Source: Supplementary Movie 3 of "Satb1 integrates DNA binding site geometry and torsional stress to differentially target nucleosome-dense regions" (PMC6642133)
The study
The authors combine live-cell imaging and sequencing to ask how Satb1 chooses its binding sites, and compare full-length Satb1 with versions lacking some of its DNA-binding domains (CUT1, CUT2, homeodomain).

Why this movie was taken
It is one of four movies, one per construct. This one shows N-C1, which keeps the N-terminal dimerization domain and CUT1 but lacks CUT2 and the homeodomain, fused to eGFP. The cells are most likely live human MCF-10A breast epithelial cells, which have no native Satb1 (the movie legend does not name them). HiLo-TIRF imaging at 20 Hz, 37 °C. Left: raw image, apparently in inverted contrast, so single eGFP molecules are dark spots; right: the corresponding trajectories alone. Coloured circles mark tracked particles; the paper does not explain the blue, green and red colours. Clock runs from 0.0 to about 17.8 s; scale bar 2.0 µm.

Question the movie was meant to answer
How do individual N-C1 molecules move in the nucleus, and how long does each stay trackable?

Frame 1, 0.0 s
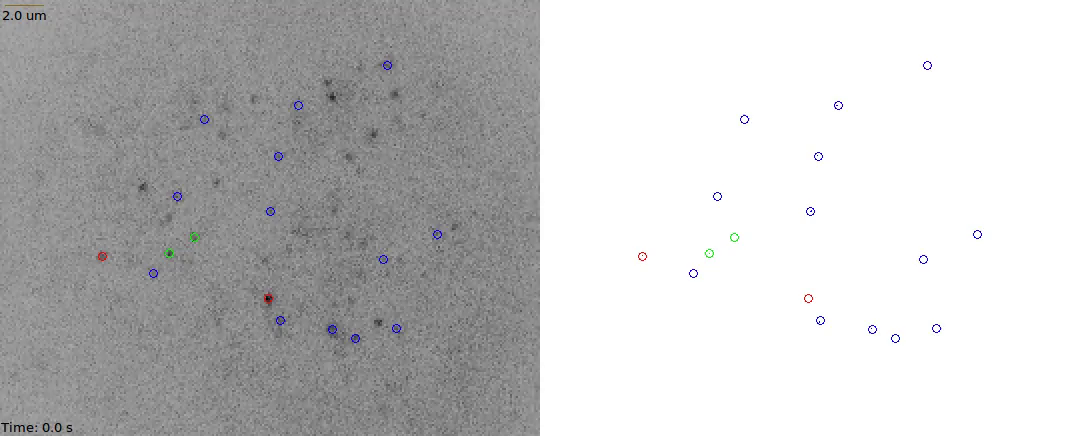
Each spot is probably one eGFP-tagged N-C1 molecule, or a small N-terminal assembly, in the nucleus of a living cell, most likely an MCF-10A cell with no native Satb1. Full-length Satb1 is known to self-associate through its N-terminus and to contact AT-rich DNA through CUT1, CUT2 and the homeodomain, helping to organise chromatin. N-C1 can still pair and keeps CUT1, so the experiment asks how well a truncated protein with one DNA-binding module per subunit searches for and holds chromatin.

A nuclear factor typically alternates between fast diffusion, which smears its light within a 50 ms frame, and slow or bound states, which keep it compact. The sharp spots are therefore candidates for slow or chromatin-associated molecules, and the faint, diffuse ones may be moving or out of focus. Seventeen particles are marked, scattered over roughly 17 µm, which fits a single nucleus although no envelope is visible. Intensities vary widely: the darkest spot could hold more than one eGFP, as dimerization would allow, or simply be better focused. Several distinct spots are unmarked, so the tracks sample only part of the population.

No paths exist yet, so binding cannot be judged. Later track loss could mean unbinding, but also bleaching, blinking or leaving the focal plane.

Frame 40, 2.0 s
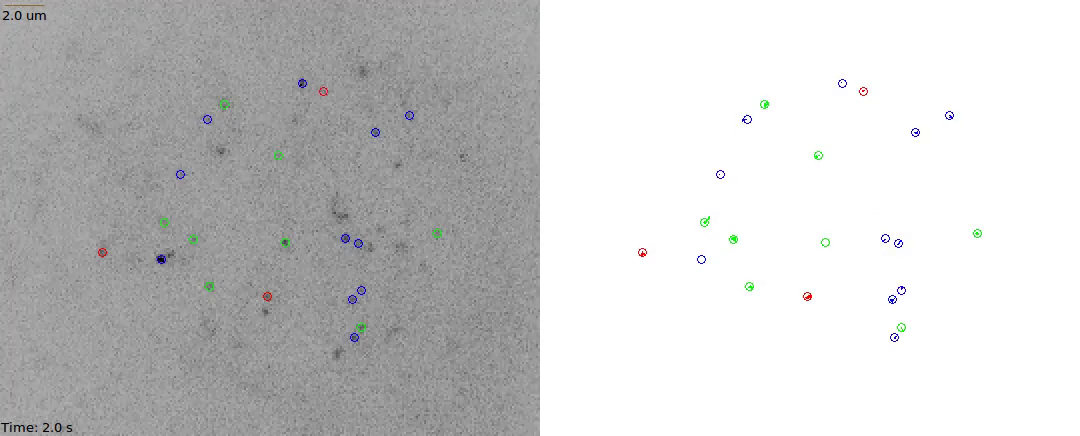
Most N-C1 molecules give up their trackable state within 2 s, while a few stay nearly in place, so the population already splits into brief and longer-lived confined states. Only about three of the seventeen starting tracks clearly persist, and their endpoints lie within roughly 0.2 µm of where they began. Confinement on this scale fits a protein riding on slowly jiggling chromatin, probably held through CUT1, though crowding or a larger N-terminal assembly could also slow it.

New particles appear throughout the nucleus as others vanish, which fits molecules entering and leaving slow states, but bleaching, blinking and focus changes also contribute. At one central site a track ended before 0.6 s and another was present by 1.0 s at almost the same position: the same eGFP may have blinked, or a second molecule may have arrived. The initially darkest spot faded without moving away, so dimming there need not mean unbinding.

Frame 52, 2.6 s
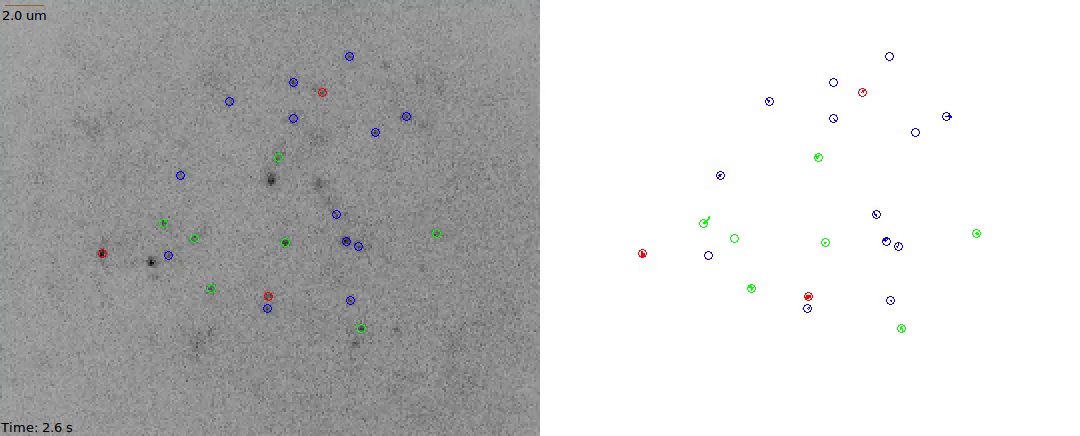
N-C1 keeps exchanging between short-lived and confined states: a little over half of the 22 particles tracked at 2.0 s are still followed 0.6 s later, mostly within about 0.1-0.2 µm of their earlier positions. Two of the three near-stationary starting molecules, at the left nuclear periphery and below the centre, are among them, and so is a newer one near the upper periphery. This persistent subset is what chromatin-held molecules should look like, though the images cannot show CUT1 contact directly.

The third starting molecule, left of centre, loses its track after 2.3 s, and another begins in the same place by 2.5 s. Stops and restarts like this, almost in place and within a few tenths of a second, occur at about four sites. Blinking of one eGFP, or a missed detection, explains such quick recurrence more simply than a second molecule binding, so track lengths may underestimate residence.

A very intense, untracked particle appears near the centre by 2.3 s. If it is the same one throughout, it shifts 0.2-0.6 µm in successive 0.1 s intervals and is much weaker by 2.6 s, far more motion than the confined molecules show. It may be a mobile N-terminal assembly crossing focus. The other spots' paleness at 2.4 s is probably display rescaling, not release.

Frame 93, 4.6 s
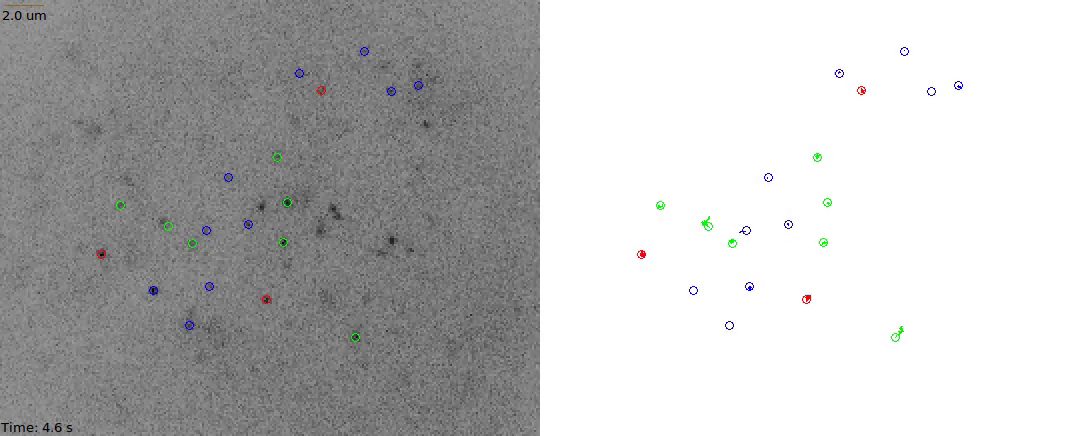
N-C1 now separates more clearly by persistence: of 23 particles tracked at 2.6 s, about eight are still followed 2 s later, and six of those remain within roughly 0.2 µm of their positions. Such molecules are probably held by chromatin, presumably through CUT1. Marker colours seem to follow whole-track lifetime: all three red tracks and five of seven green ones survive, no blue one does, and some new tracks are green from the start.

One green-marked molecule near the lower nuclear periphery stays confined until 4.2 s, then is displaced about 0.3-0.4 µm by 4.6 s. It may have let go and been recaptured nearby, as a single weak DNA contact would allow, but chromatin movement or linkage to a different molecule could look the same.

Two neighbouring central tracks end after 4.2 s, yet light remains beside the lower site at 4.6 s, so that ending cannot simply be read as unbinding.

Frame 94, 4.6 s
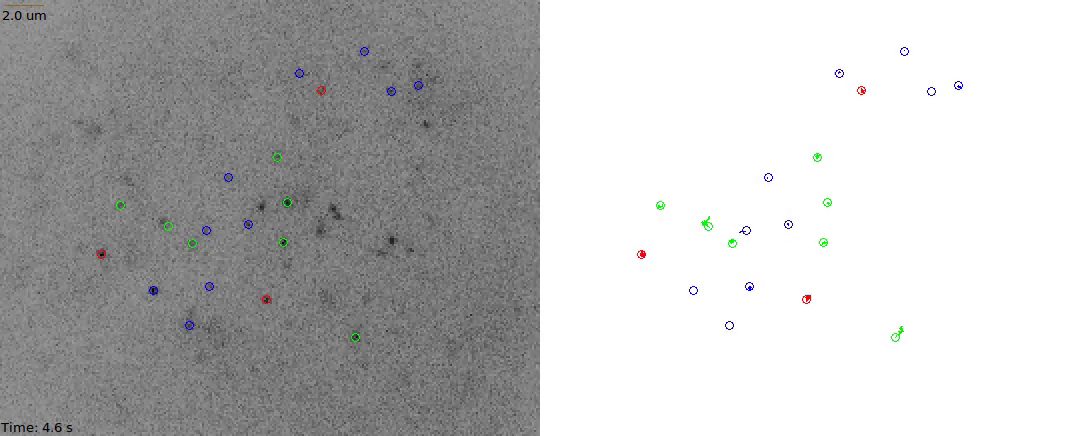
N-C1 shows no resolvable change here: the clock still reads 4.6 s, the same 20 particles are marked, and none of their paths has lengthened. This therefore adds no evidence of binding, release or movement, and the persistence of these molecules should not be counted as extra residence time.

The still view does add one caution about apparent mobility. In the left-central nucleus, one green-marked N-C1 track has its marker roughly 0.3-0.4 µm from the compact light beside it, and that light lies close to the dense cluster of the track's earlier positions. The original molecule may still be held at its site while the last step was linked to a neighbour or to noise, so this excursion is weak evidence for unbinding. The displaced molecule at the lower nuclear periphery is different, because its light sits inside the marker, which supports a real change of position there, though not proof that it is the same molecule.

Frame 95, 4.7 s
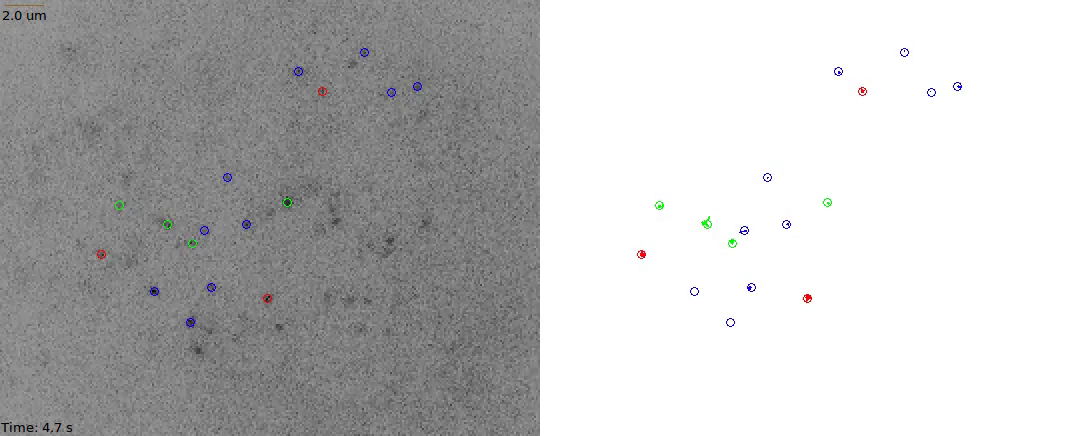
Most of the N-C1 molecules in slow states hold on over this 0.1 s, while a few drop out abruptly. Seventeen of the 20 tracks continue, with steps of no more than about 0.2 µm, and none begins. All three losses are green-marked. The central one was compact and intense at 4.6 s and has left no clear spot, while its equally intense neighbour stays put, so a global focus change is unlikely. Such a single-step loss fits one eGFP bleaching or blinking, or N-C1 letting go and blurring as it diffuses.

The displaced molecule at the lower nuclear periphery has also left its new position, but faint light is now back at the site the track held until 4.2 s, roughly 0.5 µm away. The earlier shift therefore need not have been lasting release and recapture: the molecule may have moved and come back, or a passing molecule may have been linked while the original eGFP was dark. In the same way, the left-central track has its light inside the marker again, back toward its earlier cluster, supporting continued confinement. Nearby unmarked spots became paler or shifted, consistent with mobile or defocused N-C1.

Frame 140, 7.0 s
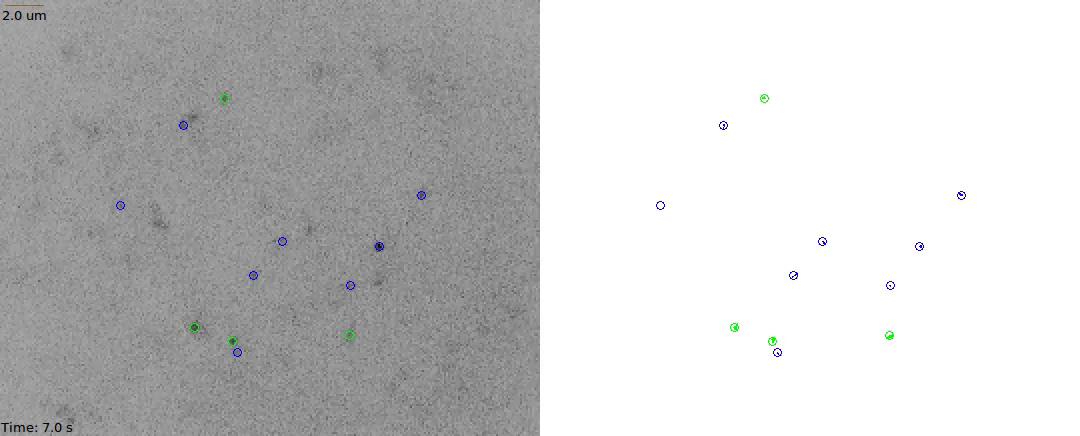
N-C1's tracked molecules turn over completely in 2.3 s, but several sites stay occupied: none of the 17 tracks followed at 4.7 s continues, and about 12 newer ones replace them. All three long-lived, near-stationary (red-marked) molecules are lost one by one, the central one by 5.1 s, the upper by 6.2 s and the left peripheral one by 6.6 s. None drifts away first. Such staggered, in-place endings fit independent release from chromatin or single-eGFP bleaching, not a shared focus shift.

The abrupt losses at 4.7 s prove brief. The central molecule is tracked again in place by 4.8 s and holds to 6.3 s; light at the site above it is back by 4.9 s, though untracked until 5.6 s. Dark gaps of 0.1-0.2 s most simply mean eGFP blinking, not release. The lower peripheral site is intensely lit at 4.8-4.9 s, then dark as a new track starts about 0.6 µm away, so escape and recapture remain possible there.

New confined states form meanwhile: two lower molecules stay within about 0.2 µm from 5.1 to 7.0 s, probably held through CUT1. At the left edge a green track is replaced in place by a new one after 6.6 s, and an intense site at right holds successive tracks. The smaller tracked number may reflect bleaching or ordinary fluctuation.

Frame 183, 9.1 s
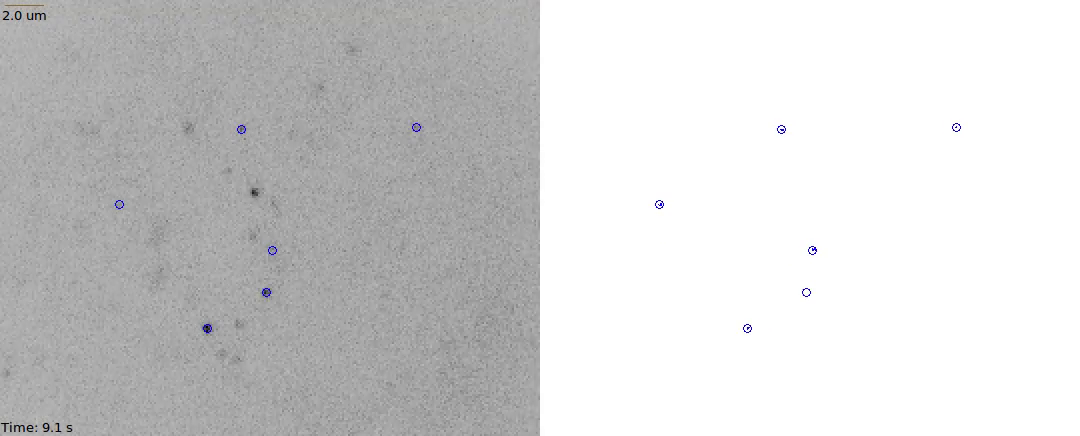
N-C1's trackable population turns over again and shrinks: marked particles stay at 12 or 13 until 8.0 s, then fall to 10 at 8.4 s and six at 9.1 s. Cumulative eGFP bleaching probably contributes, but chance or slight focus drift could too. Two longer-lived (green-marked) molecules, at the top and lower right, persist to 8.4 s. The upper stays nearly fixed and the lower shifts about 0.3 µm, within what chromatin motion or a loose hold could allow; both are gone by 8.8 s.

One central track slides about 0.5 µm over the 0.4 s to 7.4 s, in steps of 0.1-0.2 µm, then stays put to 8.4 s. It could look like capture after a short search, but compact light already lay at the destination at 6.8-6.9 s, while the track was still at its first place. Two nearby N-C1 emitters, one going dark as the other is followed, are therefore the likelier reading. The left-edge site also lacks a track at 8.0 s but regains one by 8.4 s. Repeated recurrence there fits blinking of one held molecule, or rebinding, so single tracks probably understate occupancy.

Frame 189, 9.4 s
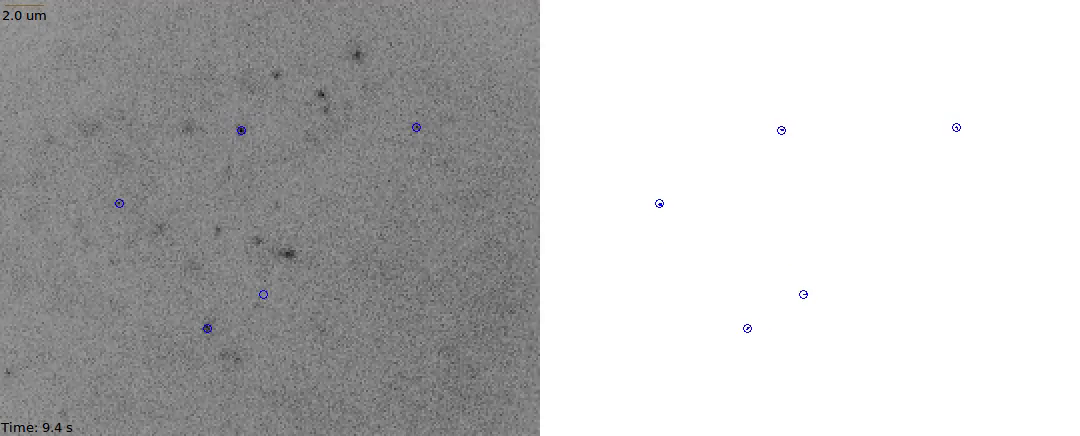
Most of the N-C1 molecules still being followed remain confined: five of six tracks continue over this 0.3 s and none begins. Four keep their positions within about 0.1 µm, and a fifth, lower central one shifts about 0.2 µm as it fades. Such hold fits chromatin association, probably through CUT1, but the interval is too short to show stable binding.

The lowest molecule stays intense until 9.3 s, then dims in place by 9.4 s, even though the display darkens overall. Partial eGFP loss from an N-terminal assembly, blinking or slight defocus could each do this without release.

The sixth track, faint and central, ends after 9.3 s. An intense particle appears about 0.8 µm away at 9.4 s, probably a different molecule or assembly entering focus. The intense unmarked particle above centre vanishes by 9.2 s, suggesting a brief visit or blinking. Meanwhile an unmarked upper site keeps light from 9.2 to 9.4 s, so the tracks also miss some short confined states.

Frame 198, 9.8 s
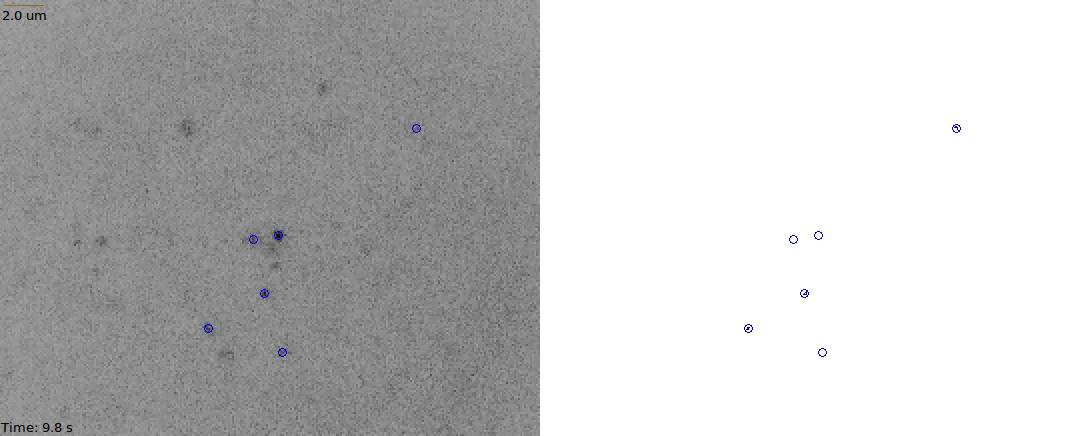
N-C1 keeps a small confined core while other molecules exchange around it. Three of the five tracks continue, all within about 0.1 µm, as expected of chromatin-held protein. The compact upper central molecule is lost by 9.5 s and the left peripheral one by 9.7 s, neither drifting first, so release or eGFP bleaching or blinking could each explain the endings.

The lower central and lowest molecules both pale and then recover in place by 9.6 s. This corrects the earlier reading: permanent eGFP loss is now unlikely for the lowest one, and blinking or brief defocus fits better.

Two intense central molecules stay compact from 9.5 to 9.6 s yet are untracked. The left one dims, and a track appears within about 0.3 µm of it by 9.8 s, so its confinement probably began before its track. The right one fades by 9.7 s; an intense particle about 1 µm away at 9.8 s could be it after release and recapture, or simply another arrival.

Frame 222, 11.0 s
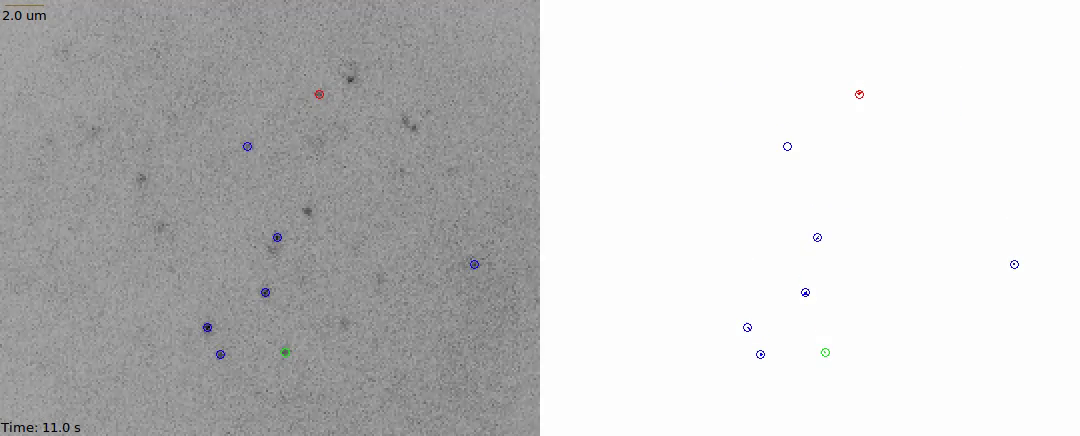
N-C1's confined population recovers for a moment: tracks rise from six at 9.8 s to 12 at 10.4 s, then fall to seven or eight. The rebound shows that bleaching alone did not cause the dip near 9 s and fits fluctuating entry into slow states, plus blinking and focus changes. It does not bring back the 20 or more tracked in the first seconds, so cumulative eGFP bleaching may still underlie the longer decline.

The intense central molecule stays within about 0.1-0.2 µm throughout while dimming, and the lower central one also keeps its place, so both are good candidates for chromatin association, probably through CUT1. A longer-lived (red-marked) track begins by 10.0 s near light already present at 9.8 s, and also stays nearly fixed.

Track endings again misrepresent occupancy. The left lower and lowest sites each lose and regain a track almost in place within a few tenths of a second, most simply by blinking. By 11.0 s, compact light also remains, unmarked, at or near two ended tracks, just right of centre and at upper right, so neither ending demonstrates lasting release.

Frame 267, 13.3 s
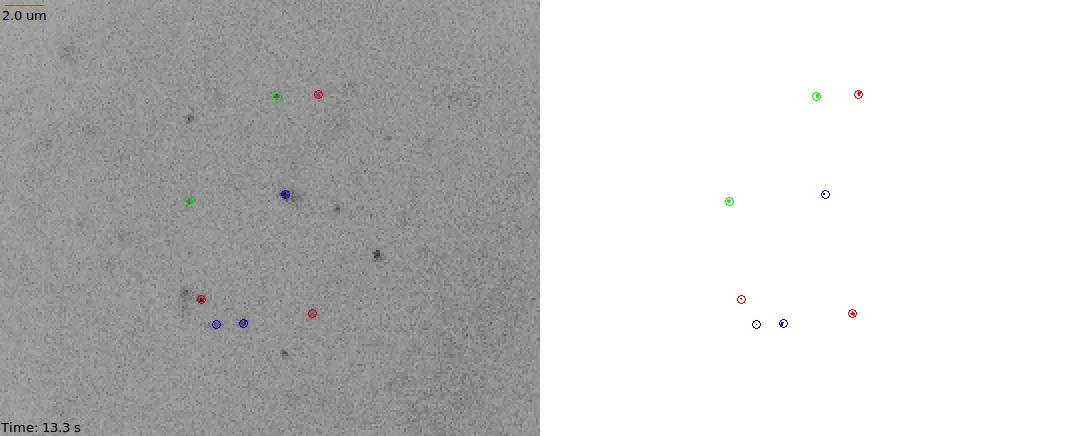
N-C1 exchange continues, but several molecules now settle into longer holds. Only the red-marked upper molecule spans the whole interval, so it has stayed within about 0.1 µm for over 3 s, the strongest candidate here for chromatin association through CUT1. New confined states join it: one beside it from 11.4 s, and two more, left of centre and lower right, from 11.8 s. All three remain nearly fixed at 13.3 s. The lower-right one fades without drifting, which fits defocus or eGFP photophysics better than movement off its site.

The two central molecules suggested earlier as chromatin-bound are lost by 11.4 and 11.8 s, so any hold was limited or their eGFP went dark. The lowest track ends after 12.9 s although compact light remains at its site, so release is not shown. Intense unmarked particles at 12.2 and 12.6 s are each gone by the next view, consistent with brief visits. Tracks fluctuate between six and ten without steady decline.

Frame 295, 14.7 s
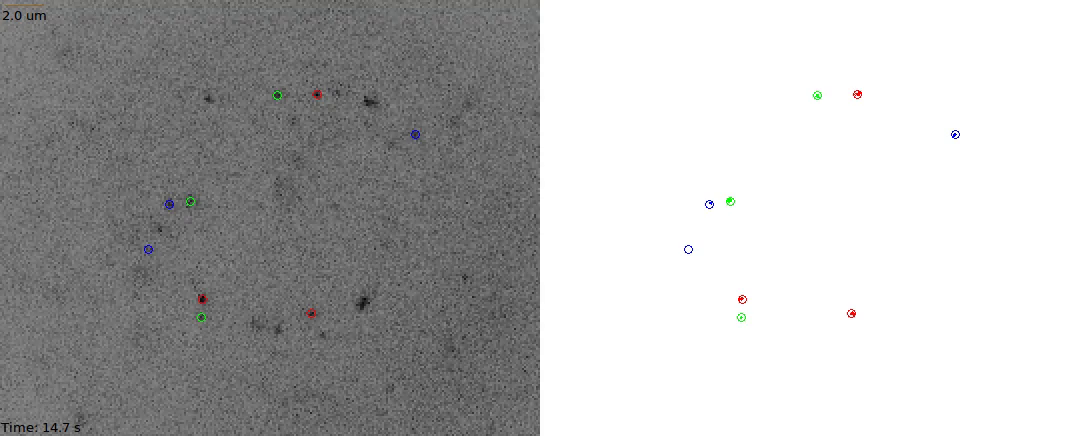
N-C1's confined core holds while briefer visitors turn over: all five red- or green-marked molecules at 13.3 s remain within about 0.1 µm, and all three blue ones are lost, again linking marker colour to track lifetime. The upper molecule has now stayed put for over 4.6 s, so even without CUT2 and the homeodomain some N-C1 is held for seconds, presumably by CUT1 on chromatin. The lower-right molecule flares at 14.2 s, pales and recovers without moving, which supports photophysics or focus changes as the cause of its earlier fade.

Two intense, unmarked particles right of centre show a different behaviour, brief pauses joined by hops. If each is the same particle throughout, one hops about 0.4 µm between 13.3 and 13.4 s and again between 13.6 and 13.7 s, staying within about 0.1 µm in between; the other hops about 0.9 µm at 13.5-13.6 s, then stays put to 13.9 s. Neither is clearly recognisable by 14.0 s. Dwells of 0.2-0.3 s between fast moves are what a searching, weakly held molecule or assembly would show, and the tracks miss them. The lowest site regains a track from 14.2 to 14.4 s, so its occupancy again outlasts single tracks.

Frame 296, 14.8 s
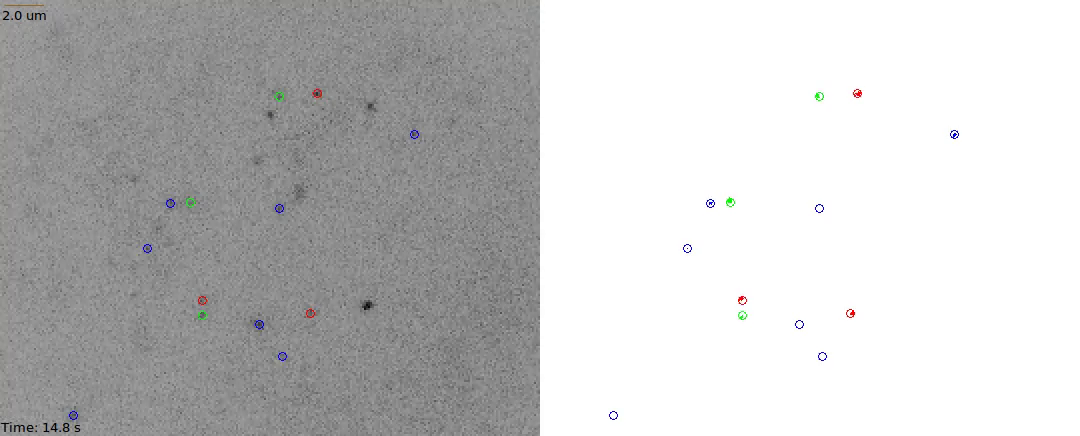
N-C1's confined molecules all hold over this 0.1 s while new ones become trackable: all nine tracks continue with steps of about 0.1 µm or less, and four brief-class (blue-marked) tracks begin, raising the total to 13. Nine of nine retained fits chromatin-held protein, probably through CUT1, but the interval is too short to add much to residence estimates. The two lower red-marked molecules pale in place, partly because the whole display lightens, so this is not evidence of release.

Three of the new tracks carry clear light by 14.8 s, at places that were dark or only diffusely lit at 14.7 s, so N-C1 has just arrived, slowed, come into focus or left a dark state there. The fourth is faint and lies at the lowest site, which already held tracks before. One new particle lies about 7 µm from the other tracked molecules, so it may be outside this nucleus.

An intense, untracked particle at lower right changes from an elongated smear to a compact spot, shifting only about 0.1-0.2 µm. This could be a mobile molecule or N-terminal assembly slowing down, or simply coming into better focus. Other unmarked spots appear and vanish, consistent with brief visits.

